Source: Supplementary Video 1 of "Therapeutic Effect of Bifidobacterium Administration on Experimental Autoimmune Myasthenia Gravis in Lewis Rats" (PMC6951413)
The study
The authors give probiotic bacteria (bifidobacteria or lactobacilli) by mouth to Lewis rats with experimental autoimmune myasthenia gravis, a model of an antibody-mediated muscle weakness disease, and use tissue sections and cell cultures to examine how the bacteria and immune cells interact.

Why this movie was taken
It is a live view of the culture system. Immature dendritic cells, grown for 7 days from the bone marrow of naïve Lewis rats with GM-CSF and IL4, are co-cultured with the probiotic Lactobacillus rhamnosus. The bacteria were labelled beforehand with wheat germ agglutinin-Alexa Fluor 555 (red), a lectin that binds sugars of the bacterial wall. The dendritic cells carry no stated fluorescent label and are seen by differential interference contrast (grey). Single panel, both channels overlaid, 60X objective. Stated interval 30 s and observation time 60 min; the file has 101 frames, so the exact time span is uncertain. No clock or scale bar is visible in the first and last frames.

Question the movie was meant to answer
How do the dendritic cells and the bacteria behave over time when they share a dish, and what, if anything, happens between them?

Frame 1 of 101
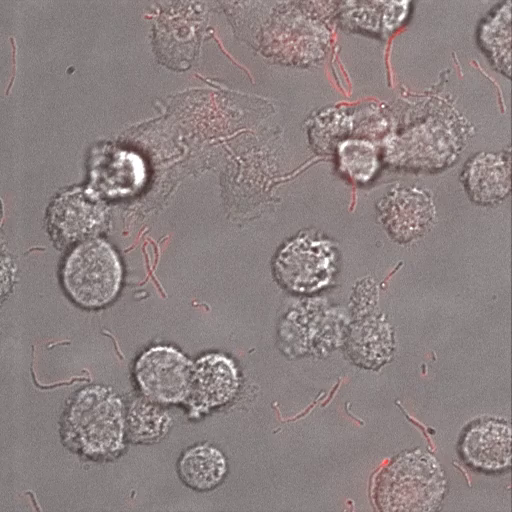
Immature dendritic cells act as the tissue's samplers: they spread thin, actin-driven veils, engulf microbes into phagosomes, and use what they digest and sense to instruct T cells. In this dish, cells grown from rat marrow with GM-CSF and IL4 meet *Lactobacillus rhamnosus*, a non-motile rod that often stays joined end to end in chains. The wheat germ agglutinin label marks the bacterial wall, so it can show whether dendritic cells ignore, bind, drag or swallow the bacteria, and how a chain as long as the cell is handled.

The encounter is already under way. Many chains still lie free between cells, but others touch dendritic cell surfaces, and one curves along the margin of a large granular cell. The dendritic cells are mixed in state: many are rounded and clustered, while a few lie flattened with broad, ruffled veils. Over one such flattened area, faintly labelled rods coincide with the cell body, and a long, barely labelled chain-like strand reaches from it to a neighbouring cluster. Diffuse, grainy label in several cells suggests earlier uptake, though lectin shed from bacteria and then endocytosed could look the same. A single optical plane cannot yet separate bacteria inside a cell from those lying on it.

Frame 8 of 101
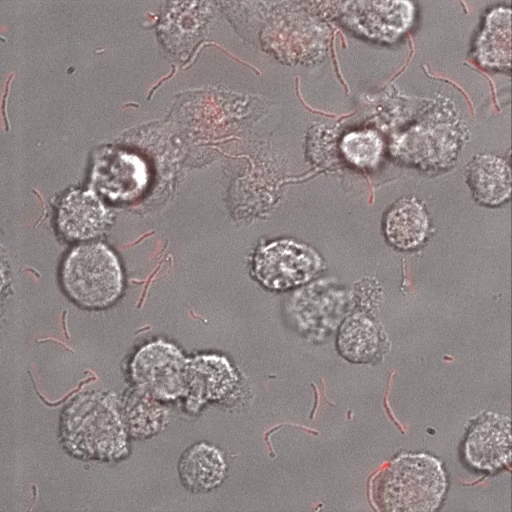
Contact is now sorting the bacteria into captured and free. *L. rhamnosus* has no flagella, so loose chains that shift and turn between frames are carried by Brownian motion and fluid currents. Against that drift, several chains hold fast: one still hangs from the rounded cell in the central cluster, another keeps curving along the large granular cell, and rods over the flattened cell stay with it. They are probably bound by surface receptors, or already inside. Touching alone is not enough, since chains along the cluster's ruffled cell come and go.

The dendritic cells are reshaping within minutes. The flattened cell draws in its lower veils and becomes more compact, and about 90 s in the strand to the cluster briefly ends free of it in a blunt, labelled tip before the cell's edge touches it again. That tip favours a poorly labelled bacterial chain, held firmly by the cluster and only loosely here. Below the cluster, a cell rounds up and extends fine projections, and a chain comes to lie end-on beneath it. The chain arched over the cluster sinks against the cells and dims, yet stays traceable to a bright spot at one end, so it is still held at the surface or just out of focus. Complete engulfment is not shown.

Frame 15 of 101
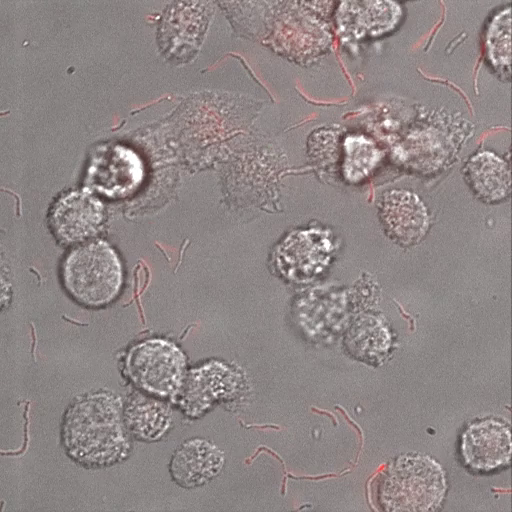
The dendritic cells are working at the bacteria they already hold, while brief contacts fail. The rounded cell in the central cluster turns angular and leans over the chain it grips; slightly less of the chain stays exposed, and a faint line now appears to continue into the cell. This fits membrane advancing along the chain from one end, actin pushing a phagocytic cup, though the cell may only be spreading over it. The chain on the large granular cell's margin has not gone further in.

The chain beneath the neighbouring round cell drifted off, so that was a passing contact, not capture. On the cluster's flank, a small cell stretches out to the labelled tip of another chain, which is gone again a frame or so later. The neighbouring round cell flattens and shifts toward the cluster, with grainy label inside it. Another cell throws out a ruffled front on one side, and the flattened cell re-spreads its lower veil, so its earlier retraction was part of a cycle of probing. Its strand shortens as the gap to the cluster narrows, with cell margins closing over its ends.

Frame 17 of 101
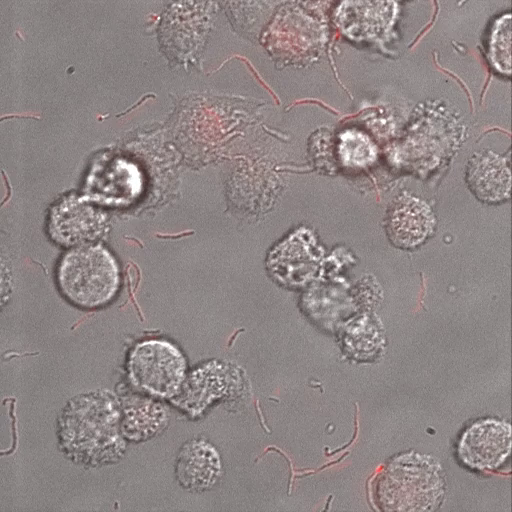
The dendritic cells keep remodelling quickly, but none completes an engulfment here. The central rounded cell loses its angular shape and rounds up again while its chain stays attached, with as much or more exposed than before. This weakens my earlier reading of membrane advancing along the chain; the cell was more likely shifting over it. The chain on the large granular cell also stays put, and another stays pinned where two cells above the cluster meet while its free part swings, as expected for a non-motile chain gripped at one point.

The flattened area now looks like two cells: a spread one holding the labelled rods, and a granular one that draws in and rounds. A faintly labelled, rod-wide chain that has crossed both since the start still links them. The strand to the cluster shows a blunt end and similar width, again favouring a poorly labelled bacterial chain over a cell process. Nearby, a vacuole-rich cell turns angular and a vacuolated lobe appears beside it, perhaps a rapid protrusion, perhaps a neighbour moving into focus.

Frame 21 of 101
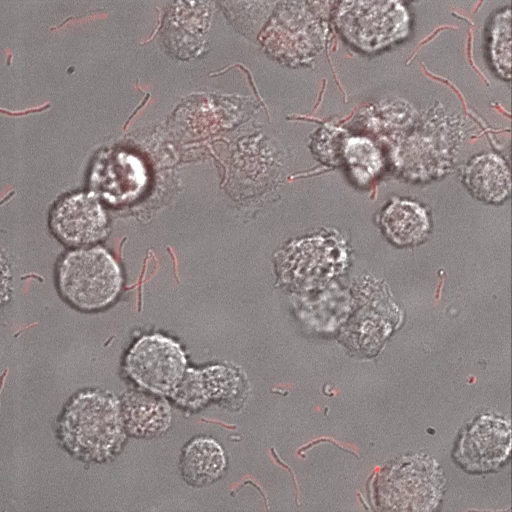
The central cells pull further over the chain they hold, while a chain stretched between two cells comes loose from one of them. The cluster's rounded cell lengthens toward its gripped chain, less of the chain stays exposed over successive frames, and a faint line runs on into the cell. This again fits membrane advancing along a bound chain, probably driven by actin, but the same cell backed off earlier, so it remains partial coverage.

The strand to the flattened area now ends freely with a labelled tip while the cluster keeps the other end. That strengthens the case for a poorly labelled bacterial chain. It comes free as the granular cell bunches into a compact, ruffled mound away from the tip; only then does that cell begin to spread a thin veil again. The curved, faintly labelled chain across the flattened cells stands out more clearly as the granular cell shifts; whether it lies inside or on top is unresolved.

The vacuole-rich cell reabsorbs its lobe and rounds up, favouring a transient protrusion over a neighbour moving into focus. The large granular cell's marginal chain still has not gone in.

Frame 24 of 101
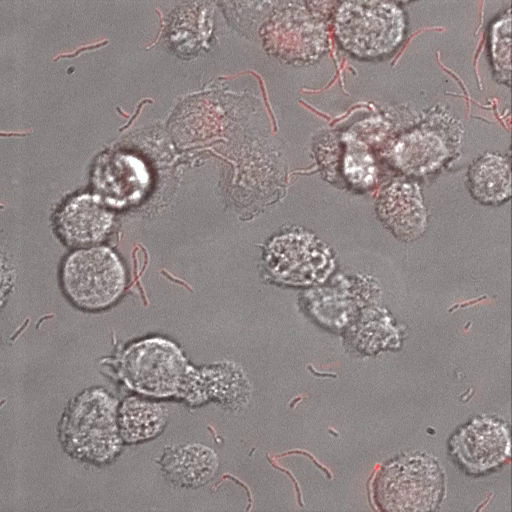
A second dendritic cell now reaches the chain held by the central cluster. The rounded cell just below it gives up its round outline, lengthens toward the cluster and presses its leading end against the exposed stub, so the chain sits at the junction between two cells. Actin-driven polarisation would explain so directed a move within a few frames; whether bacterial products, cell-cell adhesion or chance steered it is unknown. The stub remains visible, so engulfment is still incomplete, and the approaching cell's grainy label cannot be assigned to this chain.

The poorly labelled strand that came free from the flattened cells touches them again as their granular veil spreads back to its tip. Its release was therefore temporary, and such bridges form and break as the cell margins move. A lower dendritic cell extends finger-like projections into fluid without an obvious chain at their tips, so probing does not require a captured bacterium. The large granular cell's marginal chain stays outside.

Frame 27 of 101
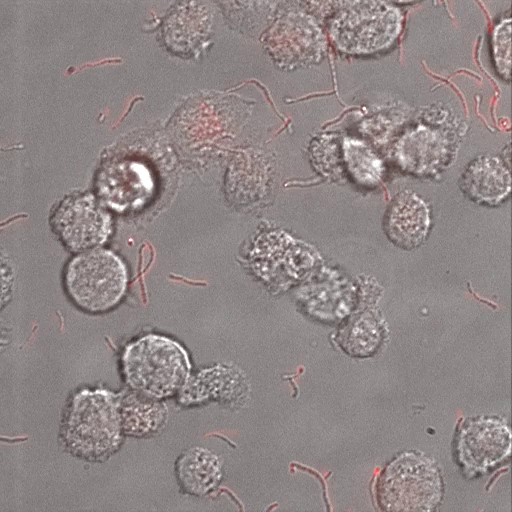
The second dendritic cell lets go of the cluster without taking the chain. It first shortens while still close to the stub, then backs away and becomes a compact oval, so last interval's approach was reversible probing rather than a commitment to engulf. The central cluster keeps its grip: the chain now spans the new gap, with its far end at or very near the departing cell's edge. More of it is exposed, so uptake has not advanced; the retreating cell may have tugged it outward, or the cluster cell's own change of shape may have uncovered it. The departing cell keeps its grainy label, which this contact need not have supplied.

Nearby, the granular flattened cell draws in its veil and again frees the tip of the poorly labelled strand, still anchored at the cluster. The vacuole-rich cell instead spreads a ruffled margin, and the lower cell retracts its fingers. Such unsynchronised cycles suggest local actin remodelling in each cell. The large granular cell's marginal chain remains outside.

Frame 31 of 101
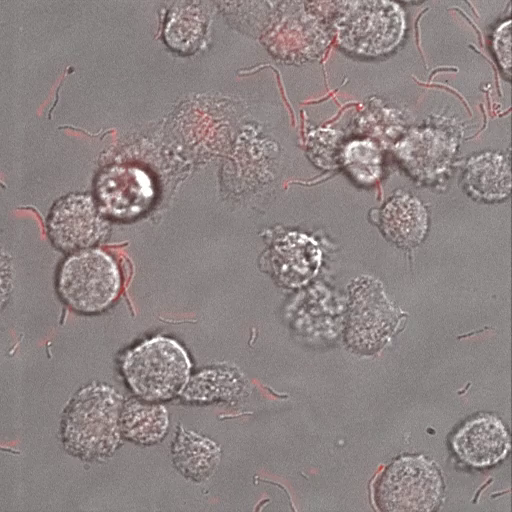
The central cluster reshapes around its chain without finishing engulfment. The rounded cell bends until the chain's base lies within its outline, then rounds up with the stub still exposed. A faint line crosses the cell between this stub and the poorly labelled strand on its other side, so the two could be ends of one long chain, partly enclosed or merely overlain. Such a length would be hard to close a phagosome around.

A new bridge forms on the cluster's upper side. A chain pinned between the two cells above swings its free end onto the chain arched over the cluster and stays there, so the two groups of cells are now joined through bacteria. Drift brings the ends together; why they hold, whether wall adhesion or lectin binding both chains, is unknown.

The oval dendritic cell renews contact with the stub, then draws back. It ends with a smooth bleb on its flank, probably membrane pushed out by cortical contraction, and fine fibres on the side away from the stub.

Elsewhere, a looped chain beside a smooth round cell lies against its margin with other chains, which may be early binding or drift. The two small lobes by the vacuole-rich cell press into one broad outline, while that cell rounds up with ruffles. The large granular cell's marginal chain remains outside.

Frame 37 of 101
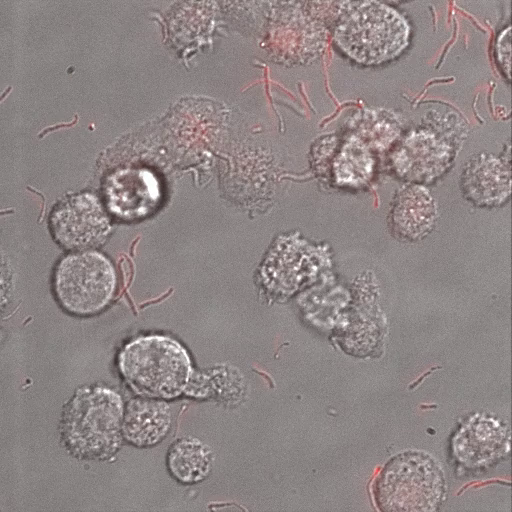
The dendritic cells keep testing the bound chain, but none clears it. The oval cell resorbs its flank bleb, as expected if actin reseals cortex under detached membrane, and reaches the stub again. It holds this contact for several frames, then slips off, leaving the chain's tip free and about as long as before, so it took no visible piece. Its grainy label looks stronger and more central; reshaping or a shift in focus could concentrate older material there, so this is not evidence of new uptake. The cluster cell turns from smooth to rough while keeping its grip, and the faint line still runs on inside its outline, consistent with a partly covered long chain.

The granular flattened cell spreads back to the poorly labelled strand. Beside the smooth round cell, the looped chain stays close while its companions scatter, so most of that gathering was drift. The vacuole-rich cell spreads against its neighbours, whereas the pear-shaped lower cell rounds up. The large granular cell's marginal chain remains outside.

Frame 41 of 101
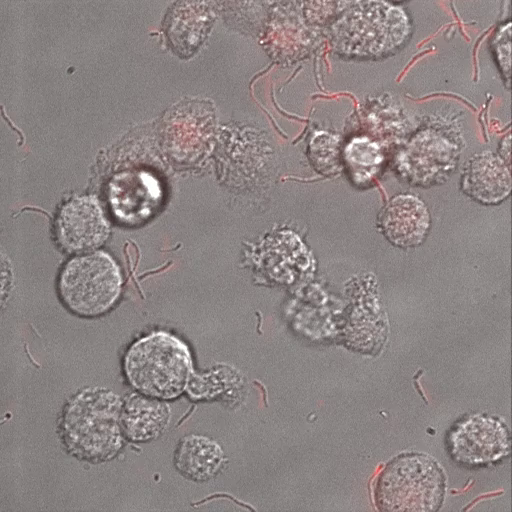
The dendritic cells round up and withdraw from their neighbours, yet keep the chains they already grip. The granular flattened cell draws back toward the spread cell, freeing the labelled tip of the poorly labelled strand, whose other end stays with the cluster. The spread cell loses its lower veils, and its radiating rods blur into a compact central patch. This could be contraction gathering internalised bacteria, or a change of focus.

The cluster cell becomes compact and smooth-edged, and its stub is slightly more exposed, so engulfment has not advanced. The oval cell, now round, first separates and then meets the stub's tip again. On the cluster's upper side, another cell's ruffled margin rises to the end of a branched-looking chain group, which now overlaps it, perhaps an early phagocytic cup. The branch is the bridging chain resting on the arched one.

The looped chain keeps its crossed, closed shape, with one tail against the smooth cell's margin in most frames, and a companion drifts back across it. A weak hold is possible, but stable binding remains unproven. The vacuole-rich cell rounds up with spiky projections. The large granular cell's marginal chain stays outside.

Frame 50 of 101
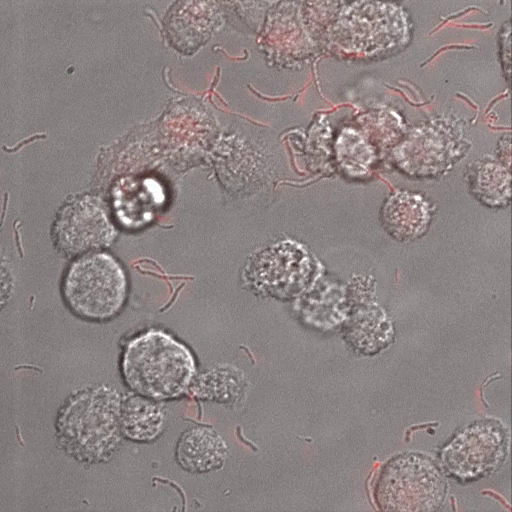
The dendritic cells gain new bacterial contacts but still complete no engulfment. The small cell on the flank of the central cluster stays fairly round until a labelled chain arrives alongside. Over the last few frames it turns angular and extends thin membrane toward the chain's ends. Such fast reshaping suggests receptor contact triggering local actin growth, though an ordinary probing cycle could coincide with the chain's arrival.

On the cluster's upper side, the ruffles rise and then flatten to a smoother edge with the chain still exposed, so the cup I suggested did not close. The rounded cell keeps its stub, and its internal line reappears as it changes shape. The oval cell briefly loses the tip, then regains it.

The looped chains swing away from the smooth cell's flank, favouring drift or at most a weak hold. Another chain lodges for several frames where the lower group's cells meet. The spread cell's compact label persists, weakening a momentary focus change as its cause. The large granular cell's marginal chain stays outside.

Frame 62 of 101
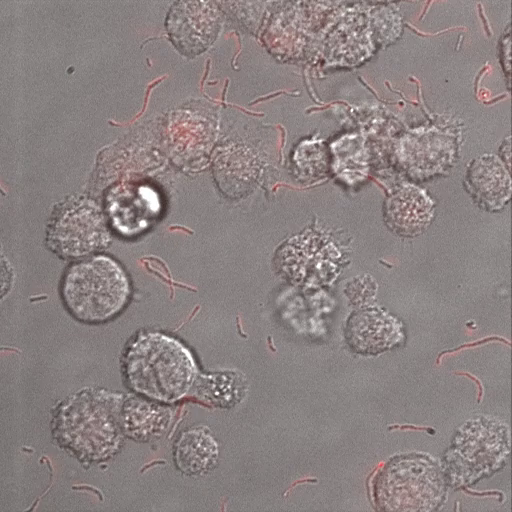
The small flank cell loses the chain it appeared to be engaging. It briefly rounds up with the chain against its margin, and the chain then projects from it before lying free as the cell withdraws. The membrane extension I noted earlier was therefore reversible probing; receptor grip was probably too weak or too local to sustain a phagocytic cup.

The central cell still holds its stub, which the oval cell leaves and later regains. A curved line now runs almost continuously across the central cell's lower edge from stub to poorly labelled strand, strengthening the single-long-chain reading, though partial enclosure and overlap remain indistinguishable. The granular flattened cell again touches and leaves the strand's tip.

The vacuole-rich cell cycles between spiky and spread, while its broad companion separates from the lower pair and shifts beneath it. In the lower group, chains persist at the cell junction, suggesting firmer retention or trapping. The large granular cell's marginal chain remains outside.

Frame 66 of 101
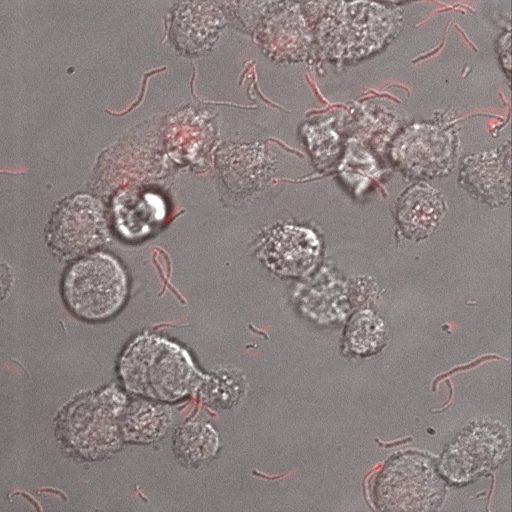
The central cell advances over the base of its stub while the oval cell gives it up. The cell sags downward and pushes out a point beside the chain rather than along it, and its bulging edge now covers up to about half of the labelled stub. The internal line still runs toward the strand on the other side. This fits membrane spreading over a bound chain, probably actin-driven, but a cell simply shifting across the chain would look the same, it has backed off before, and the tip remains free. The oval cell withdraws with its grainy label unchanged, again without a visible piece.

The small flank cell turns angular, and another chain comes to bridge it and the granular flattened cell, whose margin ruffles nearby. In the lower group, the separate round cell moves up to the chains hanging from the cell junction, so these too now span neighbours. Long chains readily engage several cells at once, which may hinder closure by any one. The vacuole-rich cell draws in its spikes, and its companion rejoins the lower pair. The large granular cell's marginal chain stays outside.

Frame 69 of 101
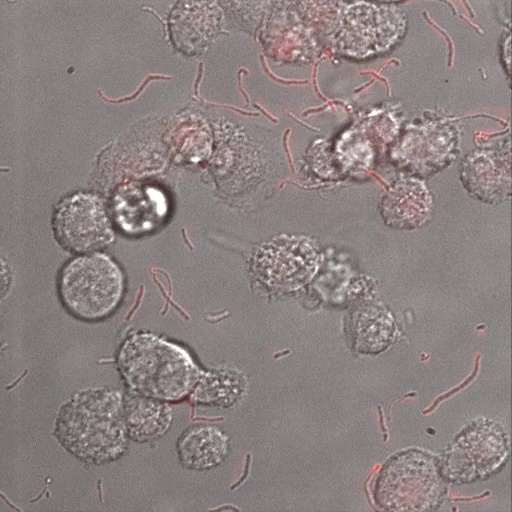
The central cell gives back the ground it gained: it loses its point, rounds up and shifts away from the stub, which again projects freely. The oval cell moves up to meet the stub's far end, so the chain once more spans both cells. Last interval's membrane advance was therefore reversible, as if the grip holds but the cup cannot close.

Meanwhile the granular flattened cell spreads a thin veil toward the poorly labelled strand and presses against its label-bearing neighbour. A labelled chain along their boundary shortens to a bright spot at the junction. It may be folding inward or being enclosed, but a chain turning end-on would look the same. The neighbour's label now appears as streaks, which favours rods within or over it rather than shed lectin alone.

The chain bridging to the flank cell comes loose as that cell rounds up. In the lower group, the round cell separates from the junction chains, which stay held. The large granular cell's marginal chain remains outside.

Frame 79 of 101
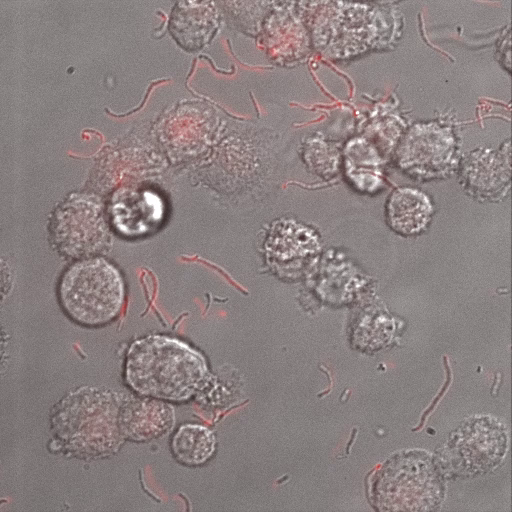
The central cell again spreads over part of its stub, but does not enclose it. It smooths into an oval, and the labelled chain runs as a curved line within its outline. In the last frame the part exposed between it and the oval cell, itself now compact and round, falls from about 28 to 18 pixels, partly because the oval cell comes closer. This supports one long chain crossing the cell, but overlap without a closed phagosome remains possible, a single frame may be a passing shape, and earlier advances reversed.

The label-bearing flattened cell also changes. The bright spot at its border with the granular cell fades, folded membrane builds up there, and the cell spreads while its streaks become a diffuse central patch. That could be enclosed bacteria gathered inward, though spreading also shifts the focal plane. A long, partly labelled chain comes to drape along this cell's upper margin, and a curled chain settles near the adjoining veil.

Other contacts stay brief: a long chain touches the vacuole-rich cell end-on and drifts off as it shows spiky ruffles. The lower round cell stretches up to the junction chains, then rounds with them at its edge. The large granular cell's marginal chain stays outside.

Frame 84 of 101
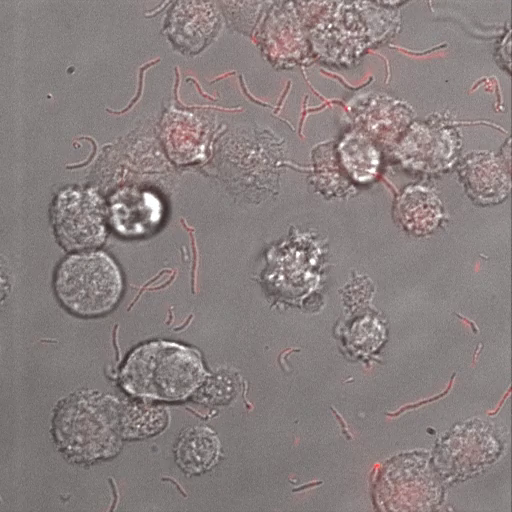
The central cell uncovers its stub again: the labelled chain projects clearly between it and the oval cell, so the brief shortening seen before was not a phagosome closing. Meanwhile the small flank cell turns angular and spreads across the poorly labelled strand, which now crosses its outline, while the strand's far tip meets the granular flattened cell's veil. For a few frames the line runs almost unbroken from that tip through the flank and central cells to the oval cell. This is the best evidence yet for one long chain contacting four cells, although over- or underlap is still possible. A chain shared this way probably exceeds what any single cup can close around.

The label-bearing flattened cell contracts and thickens at its edges, yet keeps its central label, which favours retained bacterial material over a focus effect.

The vacuole-rich cell separates from the lower pair as its broad companion blurs beneath it and largely disappears, either retracted into it or displaced from focus. The lower round cell leaves the junction chains. The large granular cell's marginal chain remains outside.

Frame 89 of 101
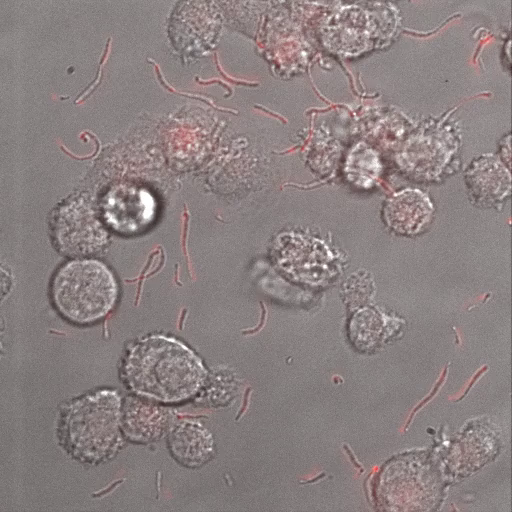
The dendritic cells shift their grip among shared chains, and still none encloses one. The small flank cell turns angular and sends spikes toward a chain now hanging from the cluster's upper side; by the end the chain lies along its margin. Two other long chains span the cluster and the cells above it, where one cell briefly swells a bright bulge and flattens again. The central cell keeps its stub, with a line still crossing its lower part. The exposed part is shorter mainly because the oval cell moves closer, so this is not uptake.

The label-bearing flattened cell loses its thick edges and spreads, while its central label persists and looks more compact. Bacterial material retained near the cell centre would explain this, though its depth is unresolved. The granular cell frees the strand's tip and folds toward this neighbour.

The vacuole-rich cell elongates as a smooth, out-of-focus lobe appears beside it, either a bleb or its companion re-emerging. The lower round cell regains the junction chains. The large granular cell's marginal chain stays outside.

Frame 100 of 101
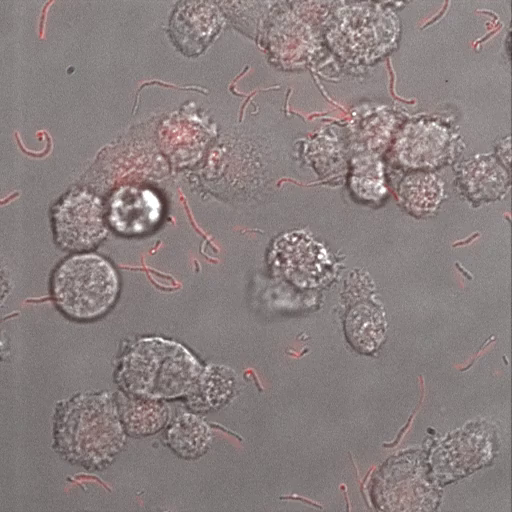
The dendritic cells come closest to taking in bacterial material at the border between the two flattened cells. The label-bearing cell contracts into a thick-rimmed body, and a short labelled chain becomes distinct at its edge. As it re-spreads and the granular cell flattens its veil, the chain ends as a compact spot ringed by folded membrane. This looks like a cup folding a chain inward, although end-on tilt remains possible and a similar spot faded earlier. Labelled streaks also sharpen in the adjoining spread cell, favouring whole rods over shed lectin.

The flank cell's chain lies along its margin, then shrinks to a small spot, from uptake, tilt or loss. The central cell bulges downward but keeps its stub, with the oval cell close by.

In the lower group the junction chains come loose as the round cell separates, so I overstated their firm retention. The vacuole-rich cell's blurred companion swings around it, probably a tethered lobe or cell above focus. The large granular cell's marginal chain is still outside, now beside another. Captured chains outlast most contacts, but complete engulfment remains unproven.

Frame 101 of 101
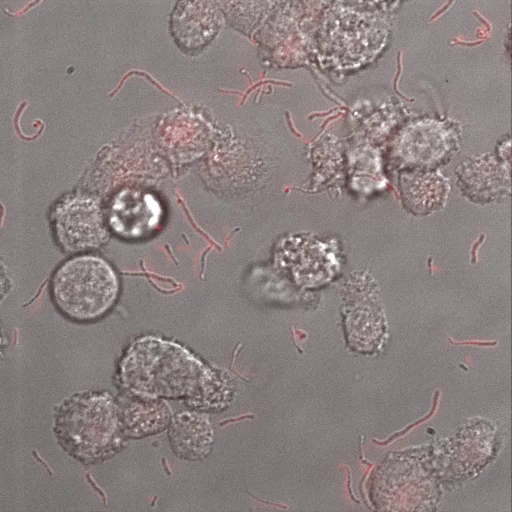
The dendritic cells end the movie still gripping chains and remodelling, with no engulfment shown to be complete. At the border between the flattened cells, the membrane pocket around the labelled spot flattens as the granular cell spreads, leaving a smaller bright point and diffuse label beside it. The bacterial material may be moving inward, but a cup relaxing or a chain tilting fits equally well. The free tip of the poorly labelled strand also becomes a compact spot while outside any cell, so such spots alone cannot prove uptake.

The flank cell turns angular, and a chain again runs from its upper edge to the cluster, making tilt likelier than uptake for the spot seen there before. The central cell keeps its stub, with a fine labelled line continuing within its outline, and the chain bridge between the cluster and the cells above it still stands. A long chain touches the label-bearing cell's ruffled margin again; a chain lay along this margin before and moved off, so this may be another brief contact. The large granular cell's marginal chain never went in: over this period, holding a chain did not ensure its internalisation.

